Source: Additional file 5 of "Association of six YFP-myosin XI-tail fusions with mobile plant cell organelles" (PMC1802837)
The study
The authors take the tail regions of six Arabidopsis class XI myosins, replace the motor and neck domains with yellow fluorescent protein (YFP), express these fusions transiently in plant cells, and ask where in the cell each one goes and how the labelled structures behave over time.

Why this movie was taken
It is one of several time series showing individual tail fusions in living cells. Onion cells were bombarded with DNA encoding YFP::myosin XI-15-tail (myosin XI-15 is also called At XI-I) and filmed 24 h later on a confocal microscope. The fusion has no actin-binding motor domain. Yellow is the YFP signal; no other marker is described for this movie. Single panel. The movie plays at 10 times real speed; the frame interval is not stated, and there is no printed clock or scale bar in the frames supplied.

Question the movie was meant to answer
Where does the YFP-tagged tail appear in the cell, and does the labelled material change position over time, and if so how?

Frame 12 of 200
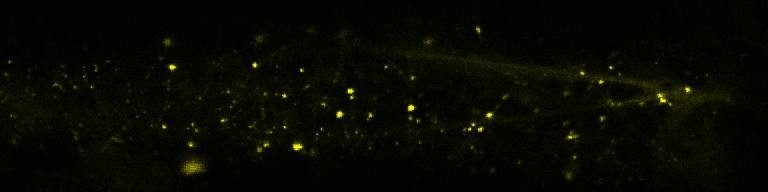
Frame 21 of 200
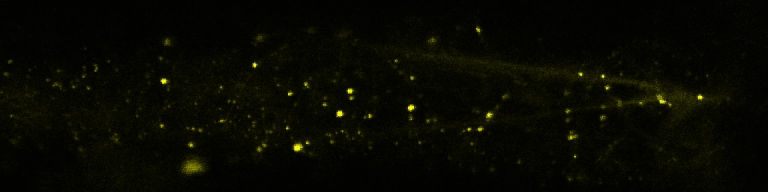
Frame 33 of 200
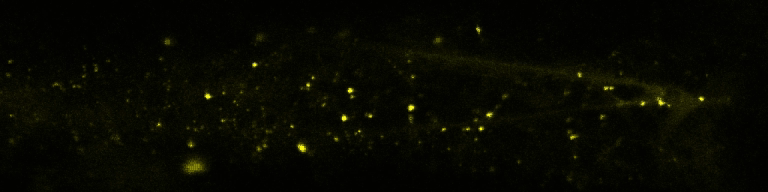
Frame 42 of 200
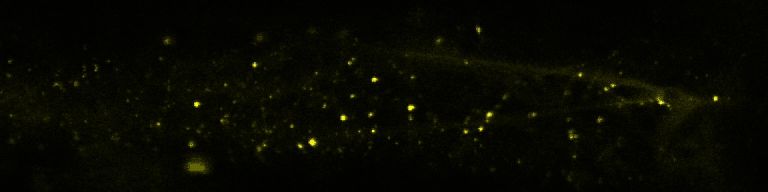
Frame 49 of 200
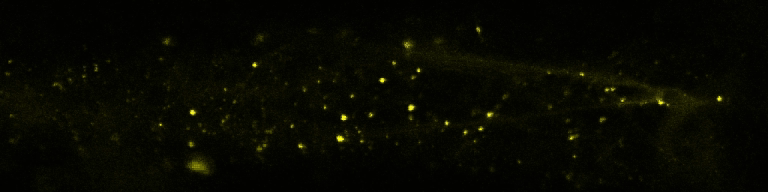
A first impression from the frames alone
Two bodies more than 100 frames apart take the same hooked path, stall at nearly the same place, then leave by different exits. One bright punctum runs crosswise in frames 15-19, turns onto the long axis (23-27), slows, slips back slightly (34-37) and leaves crosswise. A different body comes from farther out. It goes crosswise in about 143-148, turns at nearly the same place, follows much the same short path to about 165, stalls and slips back (166-171), then continues toward the junction. The notes describe each event separately. Their overlap suggests a lasting cytoskeletal layout with a turn and a branch or obstacle where cargo hesitates and picks an exit. The match is read from contact-sheet positions; actin is not labelled, so the track is inferred.

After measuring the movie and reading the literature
Two particles share a short lane, stall separately
Two glowing particles in one onion cell used the same short stretch of path roughly 140 frames apart, but they came from different sides, turned and paused at different spots, and so give no sign of a fixed stopping place.

No actin label, depth series or second cell with this construct is available, so the nature of any track, and the cause of any stop, cannot be tested here. The evidence is one pair of bodies in one onion cell, picked after the fact.

Two bright bodies, A and B, pass through the same region roughly 140 frames apart. They are separate: B sits parked from frame 1 to about frame 137 while A travels elsewhere, and the field does not drift by more than 0.4 px.

One of three claimed matches holds, in part. In frames 155-165 B runs about 22 px, three to four body widths, within 1.7 px of the line A took in frames 21-25. Some of those frames are a pause. The overlap of the two whole paths is unusual against large displacements (p = 0.011) but not against small ones (p = 0.077).

The other two matches fail. The approach hooks differ: A turns at (161,79) coming from (172,67), while B swings round through (140,63) and turns near (153,83). The stalls are 21 px apart. In the stretch where B spends 10 frames A spends 2, and where A spends 5 B spends 1. The nearest pair of pauses, 10.5 px apart, is what random placement gives (median 11.5 px, p = 0.45). The tracks miss each other's stall points by 4-6 px, so a very small obstacle beside one track is not strictly excluded, but nothing points to one.

Is lane reuse general in this cell? At corridor scale, yes: 12 of 2,098 time-separated pairs share 30 px or more, against 5.3 after 10-25 px shifts. At the scale of an exact track, no: 6-10 px shifts give 11.8. In Additional file 1, the only other movie with enough strict tracks, there is no excess (2 against 1.1). My earlier, larger excess was inflated by parked, wobbling puncta.

So the layout part of the interpretation is supported only as a lasting corridor about 10 px or more wide. The shared turn, branch and obstacle are not supported. Both bodies slip down-left at similar angles, but two events, with no such direction preferred across the movie, cannot carry a switching site.

The source paper reports motility and mean track statistics, not individual paths. Its Figure 10C-D shows crossing filaments labelled by this tail in onion, and Figure 3D faint linear structures in tobacco, so actin routes are plausible but inferred. The nearest opened study shows many mitochondria turning on a shared actin loop. Nothing new is established beyond it.

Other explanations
1. A fixed branch or obstacle where cargo hesitates and picks an exit, as proposed: about 6%. For: both bodies slip down-left after the shared stretch and exit differently. Against: stalls 21 px apart, unequal dwell in the same stretches, stall coincidence p = 0.45. The tracks do not pass exactly over each other's stalls (4-6 px), so a small obstacle off one track is not fully excluded.

2. Chance crossing of two paths: about 15%. For: p = 0.077 under small shifts, no excess at 6-10 px in the whole movie, pair chosen after the fact. Against: same line, direction and curve for about 22 px.

3. Different depths that only project together: about 3%. Both are bright and in focus on the shared stretch, but peaks are near saturation and there is a single plane.

4. Artefact (drift, repeated frames, identity swap): under 1%.

Also possible, not separately tested: B's first pause at (167,84) is sticking beside faint parked spots at (168,82) and (168,88). This would be compatible with the best explanation.

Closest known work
Nearest opened: PMC3953408 (passages). Nineteen mitochondria in 16 s turned around on an F-actin loop in a root hair. Same: successive cargo turns on a shared lasting track. Differs: actin imaged, many organelles, different cell.

PMC2504477 (opened, passages): myosin-labelled cytoplasmic F-actin lies in areas coinciding with tracks of fast organelles. Same: corridors for organelles. Differs: no pairwise path or stall comparison in the passages read.

PMC13680970 (opened, passages): runs and pauses of plant organelles. Same: stop-and-go motion. Differs: no shared stall sites in the passages read.

PMC3432474 (opened, passages): myosin XI-K:YFP vesicles on F-actin bundles. Differs: functional full-length myosin.

PMC1802837 (source, opened): same movie; general motility only.

PMC5461480 (abstract only, not opened): myosin Va cargo goes straight, turns or stops at actin intersections in vitro.

What is left as new: nothing established; a single coincident 22-px stretch in one cell.

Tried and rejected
Rejected by measurement: same hook and same stall site; drift, repeated frames, identity swap.

Withdrawn from my first version: the 23-against-7.7 lane excess included parked wobbling puncta; strict movers give 12 against 5.3 and no excess at 6-10 px. The S1 excess (3 against 0.3) also fell to 2 against 1.1, p = 0.32.

Went against or gave nothing: p = 0.077 and 0.16-0.17 for A-B overlap under small shifts; no diagonal direction peak; the kymograph shows only A and B clearly crossing the left part of the lane, so no third body tests the stall site; about 41 of 91 pairs sharing 15 px or more are expected by chance. One smaller body overlaps B's later line for 31 px, not the A-B shared stretch.

Not testable: S2, S3, S4 and, with strict tracks, S6 (10 or fewer strict movers in S2 and S6, 3 or fewer track pairs in S3 and S4). S7 was not opened (limit of five).

